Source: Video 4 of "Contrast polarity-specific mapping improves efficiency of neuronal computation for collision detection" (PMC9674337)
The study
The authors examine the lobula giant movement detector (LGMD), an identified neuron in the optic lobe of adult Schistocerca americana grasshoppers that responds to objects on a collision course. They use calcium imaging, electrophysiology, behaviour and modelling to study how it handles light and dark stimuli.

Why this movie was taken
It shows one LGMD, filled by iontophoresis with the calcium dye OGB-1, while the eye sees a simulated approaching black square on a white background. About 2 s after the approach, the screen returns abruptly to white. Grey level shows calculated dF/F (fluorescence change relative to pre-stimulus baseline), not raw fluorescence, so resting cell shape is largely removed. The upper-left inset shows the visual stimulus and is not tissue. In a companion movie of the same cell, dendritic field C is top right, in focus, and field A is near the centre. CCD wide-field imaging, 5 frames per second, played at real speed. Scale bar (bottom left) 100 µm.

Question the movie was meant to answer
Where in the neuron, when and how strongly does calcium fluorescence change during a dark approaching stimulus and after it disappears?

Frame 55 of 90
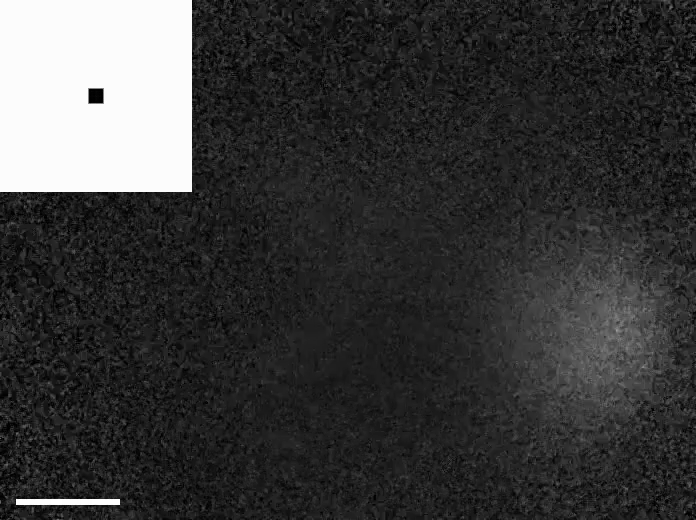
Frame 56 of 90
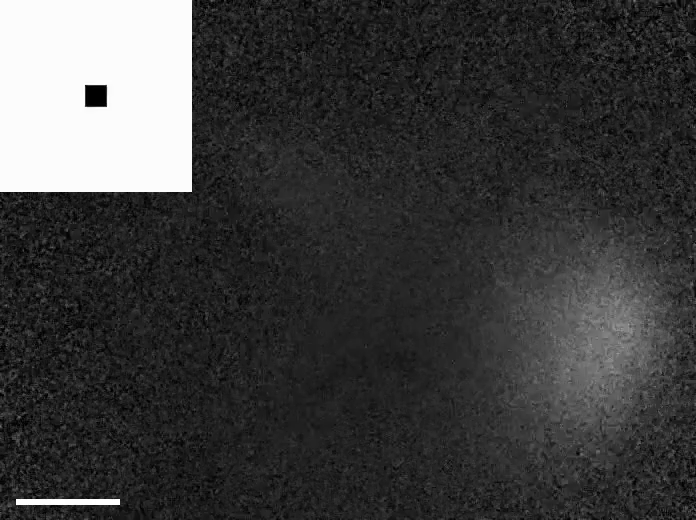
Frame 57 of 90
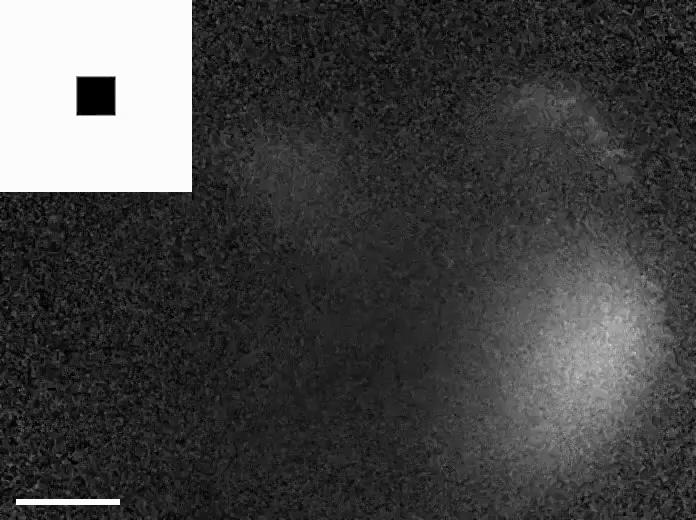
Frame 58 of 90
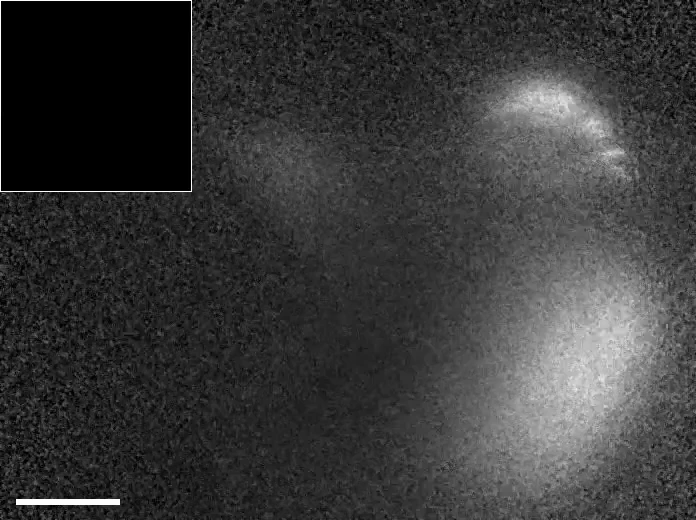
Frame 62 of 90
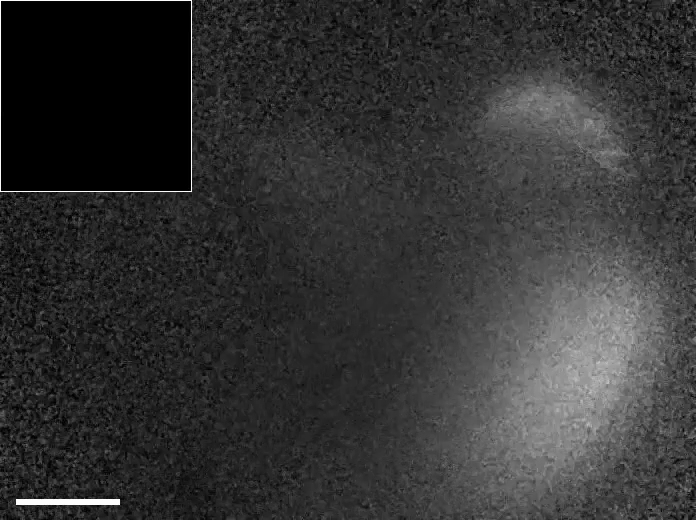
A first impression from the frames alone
Field C responds strongly to a purely dark approach, but late and abruptly. Seen: C is near baseline at frame 56 while A is already bright. It appears faintly at frame 57 and surges at frame 58, when the screen goes dark. Background and earlier work lead one to expect OFF inhibition in C, not a calcium rise. Inference: a simple split of OFF to A and ON to C is incomplete in calcium terms. C may be invaded by spikes or depolarization, have local calcium channels with a high threshold, or receive excitation from abrupt wide-field darkening. The final jump from a small square to a full dark screen makes the last option possible.

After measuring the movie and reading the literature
Second dendrite field answers dark approach late, modestly
When a dark square approaches, the part of this grasshopper neuron that prefers brightening objects also lights up, in the last fraction of a second; the response is real but modest, and the paper already plots, tests and discusses it.

First, what could not be tested: whether field C's calcium comes from its own synapses or from spikes spreading into it. That needs current-evoked firing without a stimulus, or block confined to C with firing held constant. Neither can be done on these movies, and one re-check came out partly against the synaptic reading.

The LGMD gathers dark-object excitation on dendritic field A, while field C was long treated as a target of OFF inhibition. The reader saw C light up late in a dark approach. This is real in 1 of 1 dark-loom movies. The C arc is within noise at frame 56, clear at 57 and at its peak by 58; A departs from baseline around frame 47. A template of C from the same cell's white-loom movie, filtered to ignore haze from A, jumps from z=0.9 to 14 to 51; flank subtraction agrees.

Two parts need correction. The response is not strong: the movie is shown at over four times its companion's gain, and in noise units C responds about one seventh as much as to a white loom, matching the paper's 6% against 45%. And the screen did not jump to black: the inset was downsampled from 240 Hz and extrapolates to collision at frame 58.3. In the same cell a sudden black screen after a white loom raised A but gave no C step.

On mechanism, evidence is mixed. Against simple spike invasion, calcium at the spike initiation zone starts at frame 51 and C at 57. For it, the ratio of C to initiation-zone peaks falls only from 4.45 to 3.05 between white and dark looms, and C and initiation zone rise together for the dark moving square. The lag therefore appears in 1 of 2 dark-stimulus movies.

The paper reports the finding fully. Figure 2D plots this trial and 2F,I 17 animals; Figure 4C shows the abrupt, synchronous rise. Mecamylamine removes about 75% of the OFF-loom C signal in 7 animals, though it spread to dorsal A and reduced A and initiation-zone signals. The authors write that black looms partially excite C and that neither pathway is wholly selective.

I favour weakly polarity-selective nicotinic input to C (about 60%, inferred), with spike-linked calcium the main rival (25%). The reader was right that an absolute ON/OFF split is incomplete, but the authors already say so. Only the sub-frame lag is unreported in what I read, and one 5 Hz trial cannot establish it.

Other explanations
1. Spike or depolarization invasion of C opening voltage-gated channels, about 25%. For: the C/SIZ ratio and Video 5 synchrony above; back-propagating spikes enter LGMD dendrites, decaying with distance. Against: SIZ rises from frame 51 but C only from 57, and at frame 56 SIZ is 33% of peak with C at about 0, so C is not a proportional copy of SIZ; a high-threshold version survives. C/SIZ does differ with polarity (3.05 vs 4.45 here; 2.07 dark vs 4.24 white moving squares, Videos 5 and 6), so C is not a fixed multiple of SIZ.
2. Abrupt full-screen darkening as sole cause, under 5%. Against: the screen did not jump; at the OFF flash in Video 3, A gains 4-7 grey levels (peak 14.6), C 2-4.5 (peak 172), with no template step. Caveat: the flash follows the loom by about 3 s.
3. Overlying A branches or glow from A, under 3%. Against: template and flank subtraction; synchronous C subregions in Fig 4C.
4. OFF inhibition in C hides or delays the rise until excitation outruns it: about 7% as main cause, possible as a contributor; no GABA-A block test available. The authors discuss local excitation-inhibition interaction in C.

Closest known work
PMC9674337 (opened): the source; same cell and trial, same result, with pharmacology and 17 animals. Nothing of the main finding is left as new; only the unconfirmed onset lag behind SIZ.
PMC5997271 (opened), nearest other paper: LGMD looming calcium; in the excitatory dendritic field calcium enters through nicotinic receptors, and SIZ channels open with spiking; C treated as the site of feedforward inhibition, no C calcium response in the passages read.
PMC5947989 (opened): back-propagating spikes decay into dendrites; no C calcium result in the passages read.
PMC11592146 (opened): model using OFF inhibition and ON excitation in C.
PMC13267243 (opened): no field C result found.
PMC5075876 (abstract only): EM of LGMD inputs.
Peron 2009 and Wang 2018 were not found by search; known only as cited.

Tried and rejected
Glow from A: rejected. Duplicates, clipping, saturation: not found in the C window. Drift: mainly later than the event. Full-field darkening step: rejected as sole cause. Resting anatomy match (Video 2): uninformative, r=0.11; white-loom map gives only 0.20. My first claim that C's 10% rise precedes SIZ in Video 5 (102 vs 114) is withdrawn: with matched baselines it is 103 vs 109, one imaging sample, and they coincide from 20% upward. My first remark on matched SIZ display peaks is withdrawn: the two movies have different gains. Decay-corrected ON-flash steps in A and SIZ go negative, so are not used. Inset l/|v| fit gave 0.071 s under an assumed scale, not the 0.1-0.12 s in Methods; only the collision frame is used.

